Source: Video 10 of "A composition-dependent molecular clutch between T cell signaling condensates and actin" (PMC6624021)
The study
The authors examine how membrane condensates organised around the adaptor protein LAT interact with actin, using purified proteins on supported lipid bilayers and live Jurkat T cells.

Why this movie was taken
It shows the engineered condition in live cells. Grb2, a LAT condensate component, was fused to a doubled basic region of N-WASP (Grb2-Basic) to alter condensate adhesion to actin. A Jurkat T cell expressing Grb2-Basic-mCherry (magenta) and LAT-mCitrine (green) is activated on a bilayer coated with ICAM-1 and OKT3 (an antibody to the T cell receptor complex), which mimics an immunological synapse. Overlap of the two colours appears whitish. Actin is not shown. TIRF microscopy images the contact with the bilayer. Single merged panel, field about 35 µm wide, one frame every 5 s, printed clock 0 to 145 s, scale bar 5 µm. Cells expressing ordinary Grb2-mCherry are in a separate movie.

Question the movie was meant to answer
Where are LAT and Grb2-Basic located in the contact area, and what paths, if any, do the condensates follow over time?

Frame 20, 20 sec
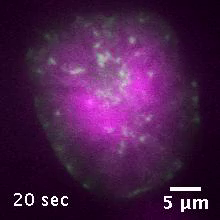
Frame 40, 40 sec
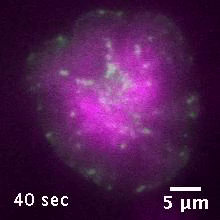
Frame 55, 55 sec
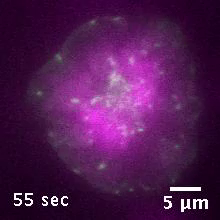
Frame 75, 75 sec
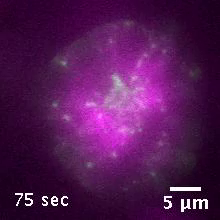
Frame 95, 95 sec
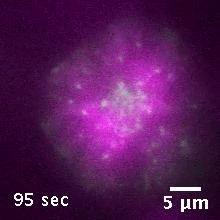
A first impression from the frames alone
Condensates with Grb2-Basic bend around the synapse centre while their inward motion continues. Frames show the outer condensate moving inward, then sweeping around the centre for about 20-25 s (nearly 400 nm/s at its fastest), then resuming a nearly radial path. The notes measured an almost unchanged inward component, so the sideways motion looks added on. From other work, Jurkat actin forms contractile arcs inside the lamella, and LAT clusters normally cross them fairly radially. Stronger adhesion through the doubled basic region could let arcs drag condensates sideways. Against a pure arc explanation, the edge notch and a rim punctum sweep the same way, so the whole lamella may shear. How much of the detour is slip-free grip and how much is lamellar shear is unresolved.

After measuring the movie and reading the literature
Condensates swing sideways as a cell flank turns
In one T cell, signalling droplets veered sideways for about 25 seconds while heading inward, and because spots at the nearby cell edge swung the same way, the bend may reflect a turning flank of the cell rather than droplets individually gripped by actin.

What cannot be tested comes first: actin and myosin are not shown, there is one Grb2-Basic cell, and no ordinary-Grb2 cell here has a similar change of edge. Cause is therefore inference.

As LAT condensates travel from the synapse edge to its centre they are carried by actin. The finding says that in this cell some bend sideways for 20-25 s without losing inward motion, perhaps because the added basic region grips circular actin arcs.

The bend is real. The rim-born condensate mostly moves at 76-155 nm/s, rises to 380 nm/s at 45-55 s, then returns to 137-165 nm/s. Relative to the moving LAT-rich centre, its sideways component peaks near 270 nm/s. Its inward component stays at 80-111 nm/s until 55 s, pauses for one interval and resumes; 'almost unchanged' omits that pause. Drift is excluded, because the opposite flank and lower edge do not follow.

The motion is shared. Of six tracked objects, four turn together by 12-21 degrees in 10 s, including a rim punctum and one at the notch, and a single 17-degree rotation describes those four to within 0.3-0.8 µm. Speed is highest at the rim, beyond the zone where the paper places arcs. I infer that a flank of the cell swung and carried condensates with it, about 60% likely. Several measurements limit this. A fifth object, lower left, does not follow the rotation. The outline tip moved half as far as the rim punctum in the fast interval and began earlier. More edge was lost than gained. Another sideways flow appeared lower in the cell at 30-40 s and was not followed up.

Controls are weak. The flow measure that detects this sweep finds no equal one in 0 of 4 independent movies, all with smaller or slower synapses. In Video 7, with ordinary Grb2, one condensate stayed within 0.38 µm of a line, but two others showed smaller sideways motion before tracking failed. Video 6 is no control: all 25 images match this cell at the same times, although its caption names LAT-mCherry.

The source paper already reports the behaviour: Grb2-Basic condensates deviate slightly but significantly from straight paths, with this movie cited, plotted in Fig 5E,F and credited to arc motion. Its population comparison is stronger evidence for an effect of the basic region than one cell. What remains is a caution: this prominent bend coincides with swing at the cell edge, which I did not see discussed in the passages read. One episode cannot show how far such swings contribute to the statistic. The other paper opened describes outward motion, missing in Jurkat cells.

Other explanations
1. The paper's explanation, Grb2-Basic gripping contractile arcs (about 25% as main cause here). For: across cells Grb2-Basic condensates deviate more (44 condensates in 12 cells vs 82 in 11, p=1.93e-6). Against, for this episode: rim and notch spots sweep too, fastest at the rim. Better grip could also help condensates follow a turning cortex; the two cannot be separated here.
2. Moving centre or whole-cell translation (about 10% as main cause, a real contributor): the centre moves about 3 µm, but A keeps -272 nm/s tangential after subtraction.
3. Drift or splice (negligible): checks.
4. The same bend without Grb2-Basic: cannot tell. Swept rim spots also carry red contrast, so they are no Grb2-Basic-free control. In the Grb2 cell (Video 7), one of 3 hand tracks stayed within 0.38 µm of a line over 6.1 µm; the other two, before they jumped to other spots, showed sideways motion up to -114 and +71 nm/s, so smaller sideways motion exists with ordinary Grb2.

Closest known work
PMC6624021 (opened) is the nearest: same cell, same bends, population deviation measured, arc-grip explanation. Left over: only that this bend coincides with swing of rim spots and change of the cell outline. PMC12936205 (opened, selected passages): microclusters leave inward paths in primary T cells by anterograde actin waves; outward rather than sideways, and reported missing in Jurkat cells. Not opened, abstracts only: PMC2912367 (physical barriers alter centripetal actin flow in T cell synapses), PMC5560663 (actomyosin arcs and TCR microcluster transport), PMC3305346 (curvature waves round Dictyostelium edges).

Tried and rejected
Drift and splices. Moving centre: reduces but does not remove the sweep. Video 6 as a control: same recording. Red/green contrast to find Grb2-Basic-free swept spots: none clear; compression and red background limit it. Sector flow: recovers the known sweep in Video 10 (-173 nm/s at 45-50 s), but also -161 nm/s at 30-40 s in the lower sector; largest in Videos 7, 8, 11, 12 are -125, -68, 90, -47 nm/s. Many zero vectors and smaller cells make this a weak negative. The Video 7 sweep was -125 nm/s in the first test; with other windows -25 and -74 (green) and -28 and -51 (red) at 45-55 s, so a weaker sideways motion with ordinary Grb2 is not excluded. Automatic outline after 115 s is contaminated by background and was not used.

